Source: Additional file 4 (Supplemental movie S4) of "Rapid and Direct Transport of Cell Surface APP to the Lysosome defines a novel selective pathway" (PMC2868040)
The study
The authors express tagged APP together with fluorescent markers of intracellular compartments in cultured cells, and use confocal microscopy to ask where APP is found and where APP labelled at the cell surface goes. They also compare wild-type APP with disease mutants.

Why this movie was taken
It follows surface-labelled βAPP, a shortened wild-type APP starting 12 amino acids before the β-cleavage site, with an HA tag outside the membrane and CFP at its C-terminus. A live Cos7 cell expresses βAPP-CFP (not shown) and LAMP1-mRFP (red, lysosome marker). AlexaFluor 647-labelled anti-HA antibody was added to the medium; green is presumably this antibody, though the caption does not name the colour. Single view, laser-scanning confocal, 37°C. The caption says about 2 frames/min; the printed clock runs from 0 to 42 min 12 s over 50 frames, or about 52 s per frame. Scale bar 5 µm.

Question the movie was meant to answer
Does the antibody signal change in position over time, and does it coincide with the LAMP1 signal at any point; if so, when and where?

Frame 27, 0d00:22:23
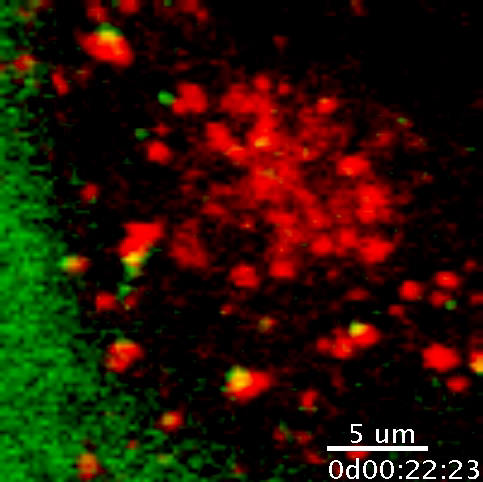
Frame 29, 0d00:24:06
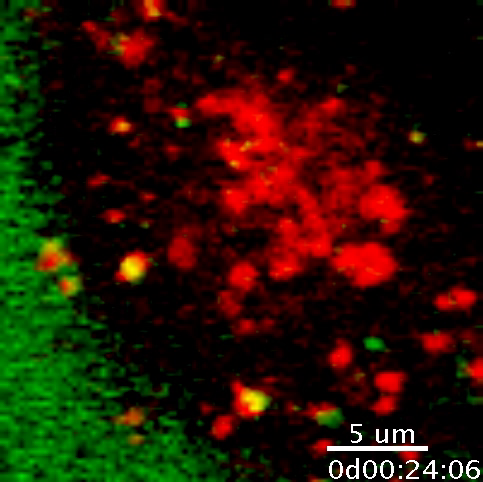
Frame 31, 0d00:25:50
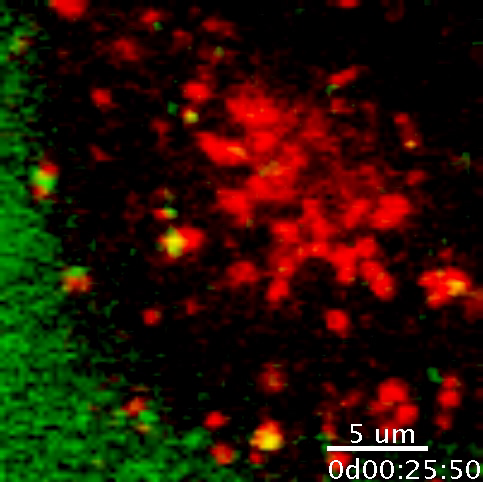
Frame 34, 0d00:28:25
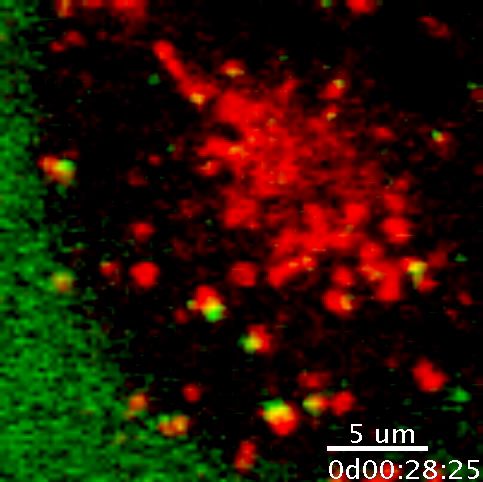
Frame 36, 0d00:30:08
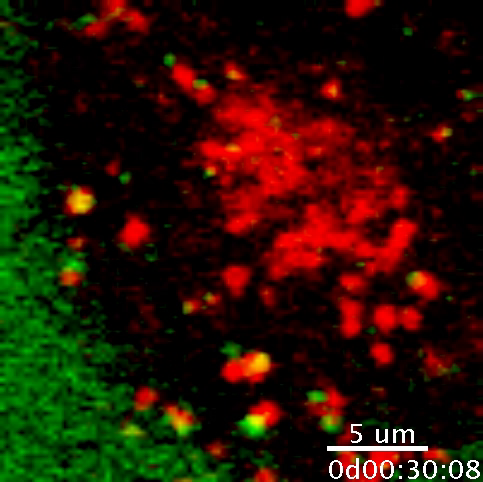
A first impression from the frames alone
Antibody stays as one compact cap that swings around its LAMP1 partner for up to about 20 minutes without spreading. The two signals move through the cytoplasm together, yet the antibody shifts between sides, looks embedded (31:51, 33:35), then comes off-centre again. It does not settle into an even fill or a ring. Content mixing of a soluble or freely diffusing cargo should even out in far less time. A carrier tethered without fusing would explain this, as would an antibody-crosslinked βAPP aggregate or intraluminal vesicle clump inside a rotating lysosome. The notes weigh docking against fusion; the solid-aggregate explanation allows true delivery without visible mixing. Single-plane resolution and sequential scanning limit the reading, and identity between time points is probable, not proven.

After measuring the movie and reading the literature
Swinging antibody cap is probably a timing artefact
The antibody spot seems to swing around its lysosome probably because the two colours were recorded many seconds apart while the organelle moved, so this movie is not evidence for an unmixed cap or a tethered carrier.

The channel delay proposed here is inferred from motion. Methods gives no channel order or track mode, and no simultaneous scan or bleaching test exists to show directly that the two signals are concentric.

The first reader saw antibody-labelled APP riding with a LAMP1 organelle but appearing first on one side, then another, and thought of cargo that never mixes. In two of two measured pairs the side-switching is in the pixels: median offsets are 0.35 and 0.40 um, with directions that do not persist. Identity between frames is probable only.

The organelles move about 1 um between frames. If one colour is recorded seconds after the other, concentric signals separate along the path the organelle is about to take. A swinging cap has no such arrow of time. The offset lies along the next LAMP1 step in 25 of 30 and 11 of 13 frame pairs, against 20 of 30 and 7 of 13 for the previous step. Fitted delays are 0.33 and 0.22 of a frame; the reverse fits are near zero. The asymmetry is clear for the lower pair (p=0.0027) and short of significance for the left pair alone (p=0.057).

Without tracking, the whole cell shows the same order in 16 of 23 frames (p=0.033). In the FL-APP movie S3 the order is opposite, in 26 of 28 frames, as if the antibody were scanned first there. A long-lived pair was not followed in S3.

Several results temper this. Across automatically found pairs in the main movie the excess is slight, 53-54% positive. Linear delay explains only 38% and 28% of the offset variance. A delay of exactly one third missed several observed values; shorter delays fit. In model fits the no-delay cap fails for the lower pair (p about 0.004), yet is allowed for the left pair alone (p about 0.12). Delay with no cap fits both, and so does delay with a cap of about 0.15 um.

In the lower pair, the only one so measured, the antibody widens toward the LAMP1 width, from 0.70 to 0.86, against the claim that it never spreads. Clipping and continued uptake could contribute.

The paper reads its live frames (Figure 7) as delivery to LAMP1 structures; the passages and Figures 7-9 discuss neither offset nor delay. The pitfall is in print (PMC3984138), and the group's later work reports fusion of large APP vesicles with lysosomes (PMC4501290). What is left is a caution: for these two pairs, side-switching should not be used to choose between docking and fusion.

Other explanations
1. Tethered carrier without fusion as main cause (about 0.07). For: separate peaks in frames 36, 42, 47; the left pair alone does not exclude a no-delay swing. Against: time asymmetry in the lower pair and combined.
2. Crosslinked aggregate or intraluminal clump in a rotating lysosome as main cause (about 0.08). For: antibody crosslinking increases APP delivery to lysosomes in the later paper (PMC4501290). Against: no-delay cap fails for the lower pair; green widens.
3. Delay plus a real eccentricity of about 0.15-0.35 um (a variant within the delay account). Not excluded: delay 0.25 with cap 0.15 fits the lower pair as well as zero cap (p 0.24 against 0.26), and delay 0.2 with cap 0.35 and persistent motion fits the left pair (p 0.46).
4. Fixed channel shift: rejected for the lower pair and across pairs (mean offset about 0.03 and 0.02 um). The left pair has a mean of 0.20 um in y from 14 frames, not explained by a global shift.
5. Identity swaps: possible in frames 24-26 and 46; usually no other green peak within 45 px.

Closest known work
Nearest: PMC3984138 (opened by keyword): non-simultaneous two-channel imaging of moving vesicles confounds colocalization; tests robustness to delay. Same artefact; other cargo. Nothing new in kind is left: only its measurement in these two APP movies.
PMC4501290 (opened by keyword): same group, HA-betaAPP-CFP in SN56 cells; ~1 um APP vesicles reported to fuse with LAMP1 lysosomes, gold in hybrid organelles by EM, more delivery after crosslinking. No swinging cap in the passages read.
PMC8186482 (opened by keyword): tethering, pores and kiss-and-run of late endocytic organelles in HeLa cells; makes rival 1 plausible in general, no APP.

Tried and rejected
Fixed channel shift. No-delay swinging cap: rejected for the lower pair, not for the left pair alone. Delay of exactly one third with zero cap: outside several simulated ranges for frames 26-50, replaced by a range of about 0.2-0.4. Automatic tracking of the left pair found the wrong object, so its positions were picked by hand from the detected peaks. Automatic pairs across the cell include chance neighbours and show only slight asymmetry in this movie. Fixed-cell control from Figure 8A too coarse.

